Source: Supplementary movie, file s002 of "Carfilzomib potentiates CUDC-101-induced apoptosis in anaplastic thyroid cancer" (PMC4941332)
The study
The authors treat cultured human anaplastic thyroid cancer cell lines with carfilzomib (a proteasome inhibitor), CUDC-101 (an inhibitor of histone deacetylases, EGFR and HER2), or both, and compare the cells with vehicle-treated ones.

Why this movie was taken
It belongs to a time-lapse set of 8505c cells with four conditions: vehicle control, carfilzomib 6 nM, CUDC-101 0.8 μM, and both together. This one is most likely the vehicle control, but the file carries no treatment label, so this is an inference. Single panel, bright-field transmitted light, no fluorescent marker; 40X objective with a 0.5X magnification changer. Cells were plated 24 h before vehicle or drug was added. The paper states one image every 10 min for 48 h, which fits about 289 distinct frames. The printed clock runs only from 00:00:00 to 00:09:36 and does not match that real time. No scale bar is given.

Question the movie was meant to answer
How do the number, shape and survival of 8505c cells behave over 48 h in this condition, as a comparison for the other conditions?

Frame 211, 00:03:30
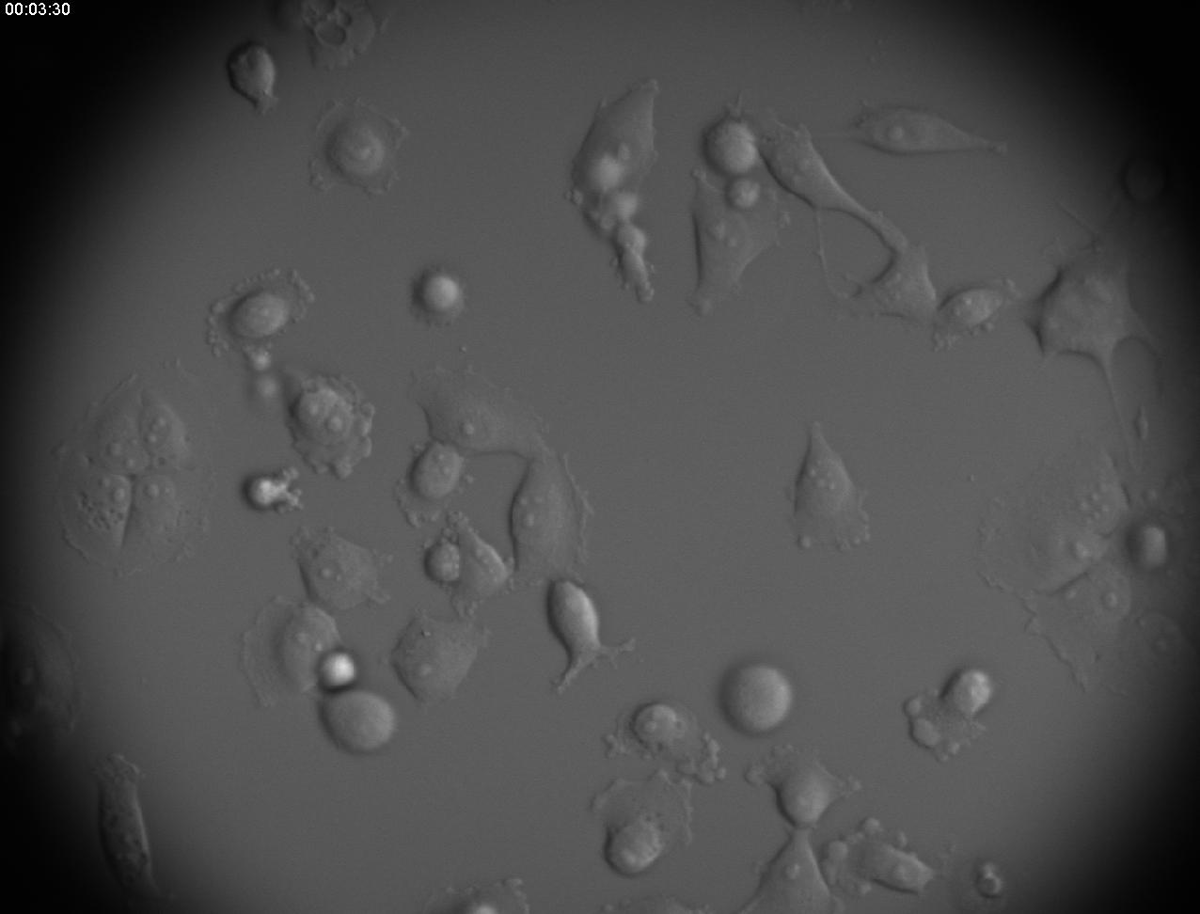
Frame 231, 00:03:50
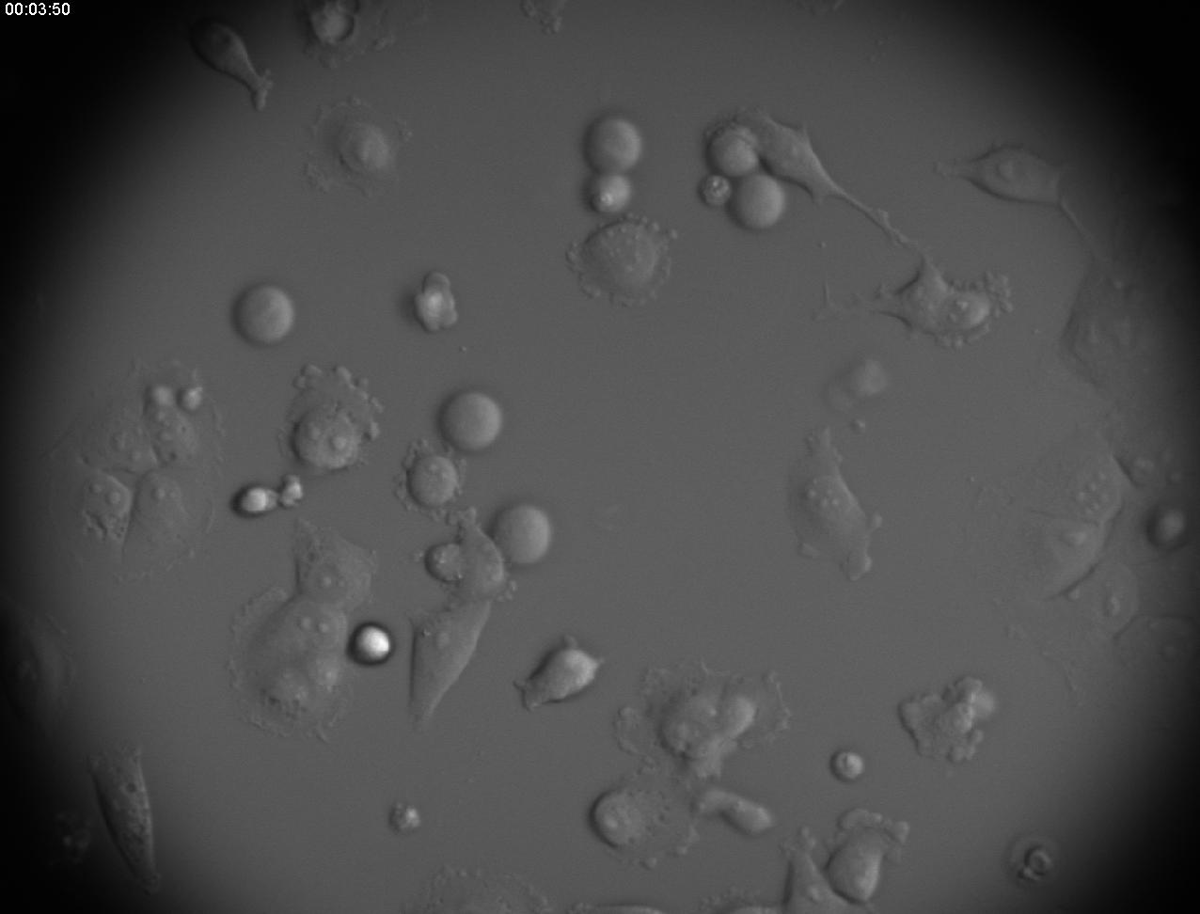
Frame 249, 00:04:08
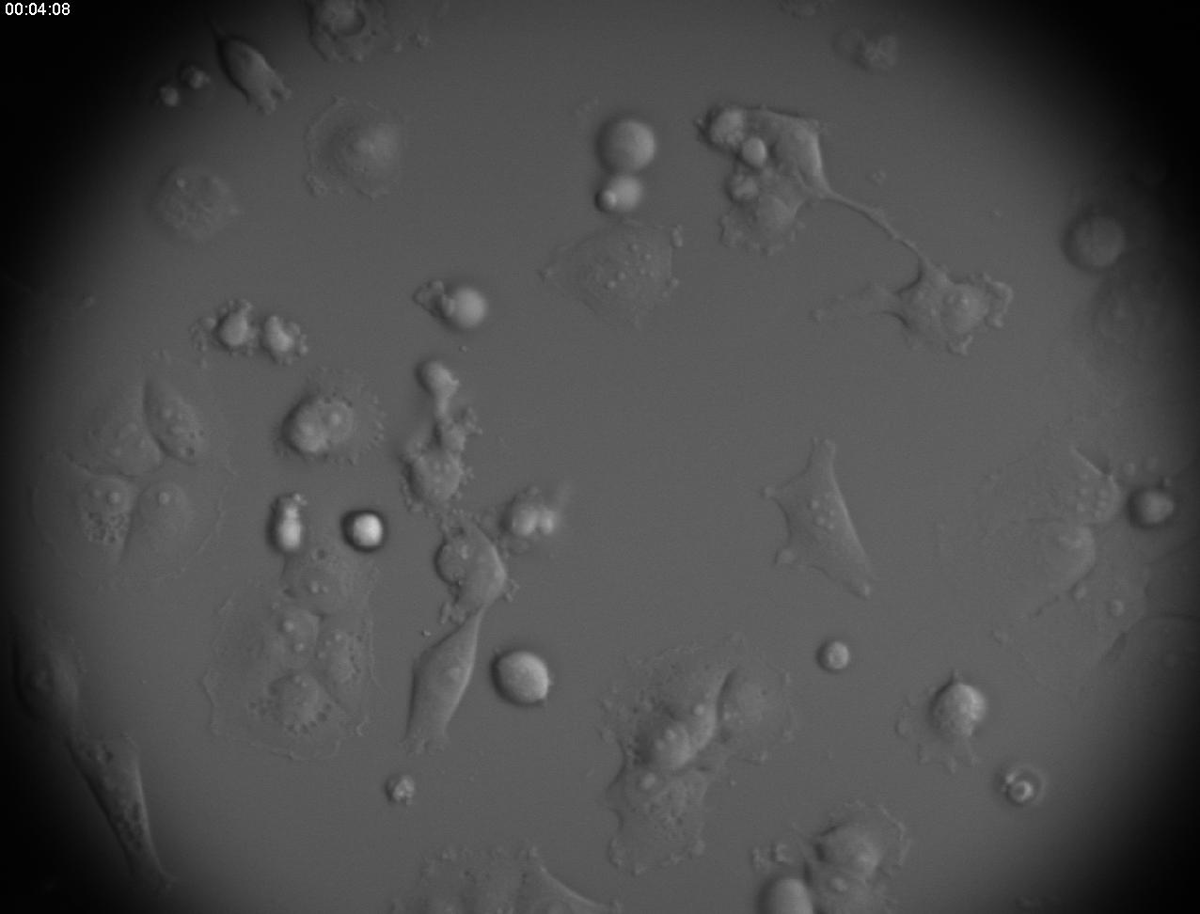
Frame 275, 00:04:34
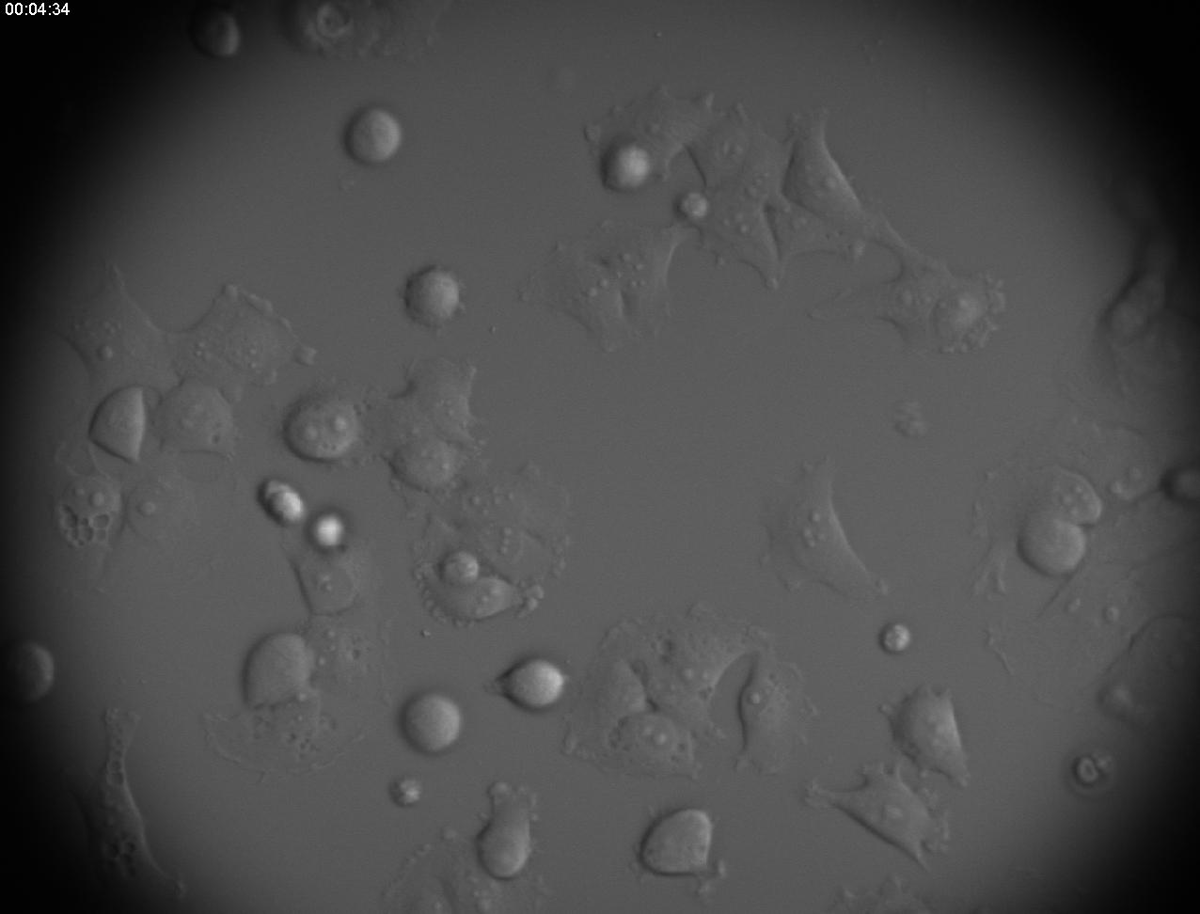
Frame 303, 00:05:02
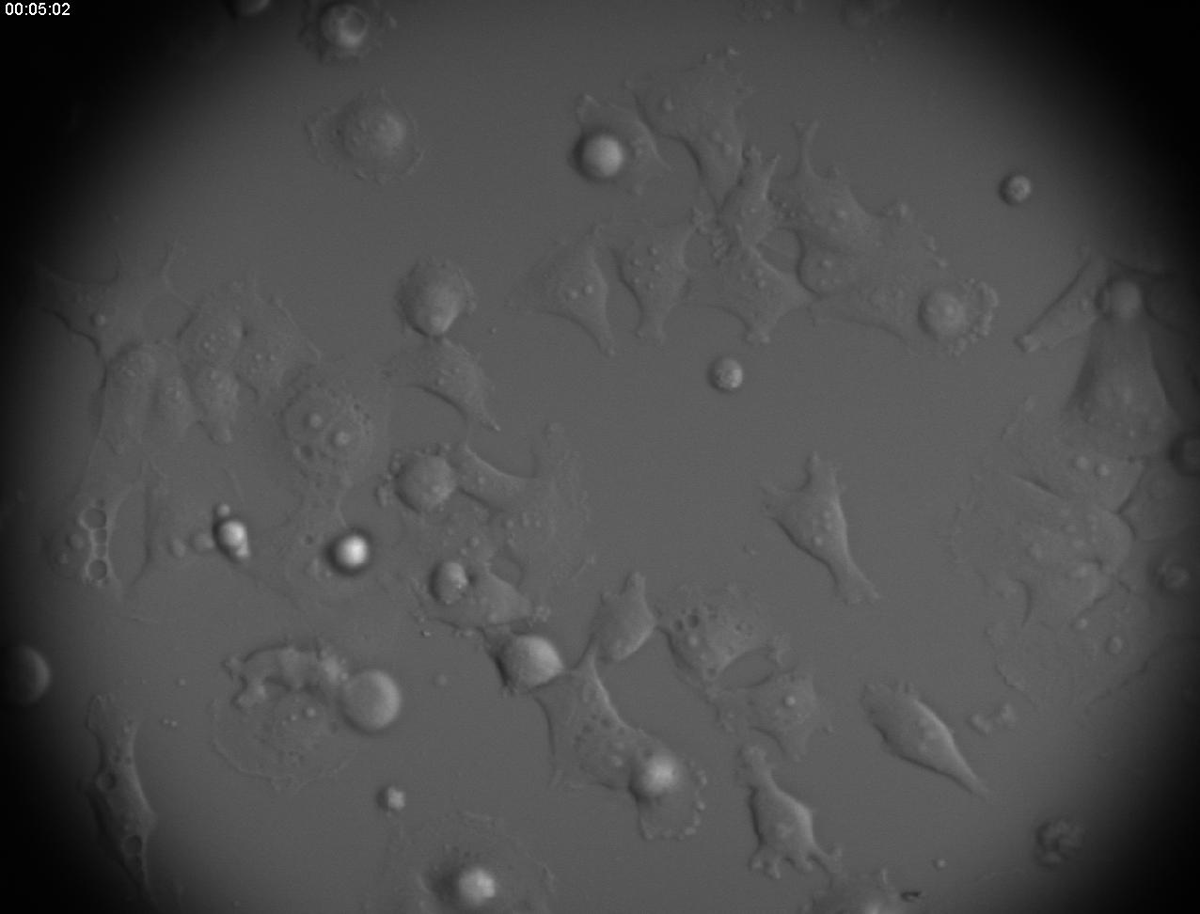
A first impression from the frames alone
Cells rounded for very different times leave the rounded state almost together. Seen: about five separated cells are smooth spheres at frame 231. By frames 247-249 nearly all have become elongated, lobed and blebbing bodies. By my notes, they had been round from roughly 50 minutes to about five hours on the scaled clock. Independent mitotic timers would spread exits according to entry time, so a shared release is possible, such as recovering proteasome activity or a change in medium or temperature. At least one neighbouring upper-centre sphere did not exit, so the release is partial. With this few cells, coincidence remains possible.

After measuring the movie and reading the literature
Cells dividing together is mostly shared start
Five rounded cancer cells did divide within about an hour, but four of them had also rounded up within about an hour of each other, so no common release signal is needed to explain it.

The tests that matter come out against a shared release. Of the six cells scored as mitotic at frame 231, whatever they did next, exits are no closer together than their entry times predict (p = 0.55). Two things could not be tested: the cause, because no reporter or incubator record exists, and the coincidence of the one long-held cell, because n is 1.

What is seen is real. Five of five named spheres elongate and split between frames 233 and 244. That this is anaphase and cytokinesis is inferred from shape. Four of the five had been flat until frames 216-226 and stayed round for 85-125 minutes. Only one, in the upper-centre group, was held for about five hours. The neighbour said to resist rounded at frame 226, with the last of the five, and divided at 255: slower, not refractory.

Across 20 scored mitoses, at most five exits, and also at most five entries, fall in any 12 frames. Shuffled durations give 4.2 exits, p = 0.30; a simulated release was caught in 60 of 60 trials, and scoring jitter leaves p at 0.21-0.80. Against this reading, the five hand-picked cells give p = 0.014 and the window chosen after the fact p = 0.08; both select on the outcome, and without the long-held cell p is 0.78. No stage, focus or brightness event was found.

None of the three companion movies repeats it. None of 18 scored vehicle exits falls at 231-249. s003 shows two divisions 20 frames apart and s004 none, with low sensitivity.

Figure 1 identifies this file as the carfilzomib 6 nM movie and s001 as vehicle, at about 5 minutes per frame rather than the stated 10. A recovering proteasome was therefore a fair idea, but six of six scored cells entering after frame 230 still took 11-18 frames. For entries after frame 170 the median is 18 frames under carfilzomib (n = 15) and 8 in vehicle (n = 13), p = 0.0002. That is one field per condition and one unblinded observer. It fits a drug that slows the protein destruction needed for anaphase, but the mechanism is untested here; related inhibitors delay or block this step. The paper passages I read report G2/M accumulation, not single-cell mitotic timing.

Conclusion: near-coincident divisions inherited from near-coincident entries in four cells, plus one coincidence.

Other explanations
1) Shared release by recovering proteasome activity or a medium or temperature change (about 4%). FOR: the 61-frame cell exits with the others (1 of 5); the movie is carfilzomib-treated; post hoc p = 0.014 and 0.08. AGAINST: p = 0.55 for all 6 cells mitotic at 231, p = 0.30 for 20 mitoses; 1 of 6 exits 11 frames after the rest; 6 of 6 scored cells entering after frame 230 still take 11-18 frames (vehicle median 8 after frame 170). Proteasome activity, medium and temperature records are not available, so cause is untested.
2) Related cells entering together, as an explanation of the entry bunching (possible, and not a rival to independent exits). FOR: some are neighbours. AGAINST: lineage not traced; other cells are hundreds of pixels apart.
3) Local contact triggering exit (about 3%). FOR: the two upper-centre cells are neighbours and exit 3 frames apart. AGAINST: the isolated upper-left sphere exits first.
4) Focus, stage or frame artefact (under 2%). AGAINST: shift, focus, brightness and duplicate checks.

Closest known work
Nearest: PMC5077699 (opened, passages): mitosis is short and remarkably constant in single MCF10A cells, so entry time largely fixes exit time. Same principle; differs in line, markers and lack of drug.
PMC3492190 (opened, passages): partial APC/C inhibition by proTAME in HeLa gives some cells a brief metaphase delay and others a long arrest; lists proteasome inhibition among causes of cohesion fatigue. Resembles the mix of short delays and one long hold here; differs in drug and line, and my mechanism is untested.
PMC3149067 (opened, passages): 20 µM MG132 holds metaphase; differs in full block.
PMC4941332 (source, opened): G2/M accumulation, population level only.
Left as new: nothing for the claimed release. No paper on shared mitotic release under carfilzomib was found (searches 24-27, 32, 33, 36).

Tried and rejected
- Duplicate frames, stage shift, focus or brightness step at 231-249: none.
- Automatic sphere counts: too many non-mitotic round cells; replaced by tracks checked by eye.
- First census (16 mitoses, tracks of at least 8 frames) was biased to long mitoses; redone with shorter tracks, 20 mitoses.
- Test on the five selected cells, p = 0.014: selected on the outcome, so replaced by all 6 cells mitotic at frame 231.
- Excluded: bright or dead spheres, interphase blebbing cells, edge cells. The census covers entries to about frame 350 (main) and 420 (s001) and misses crowded or dark areas. One unblinded observer; some entry frames are uncertain by several frames.
- Not possible here: chromatin or cyclin B reporters, proteasome activity, incubator records, replicate fields.

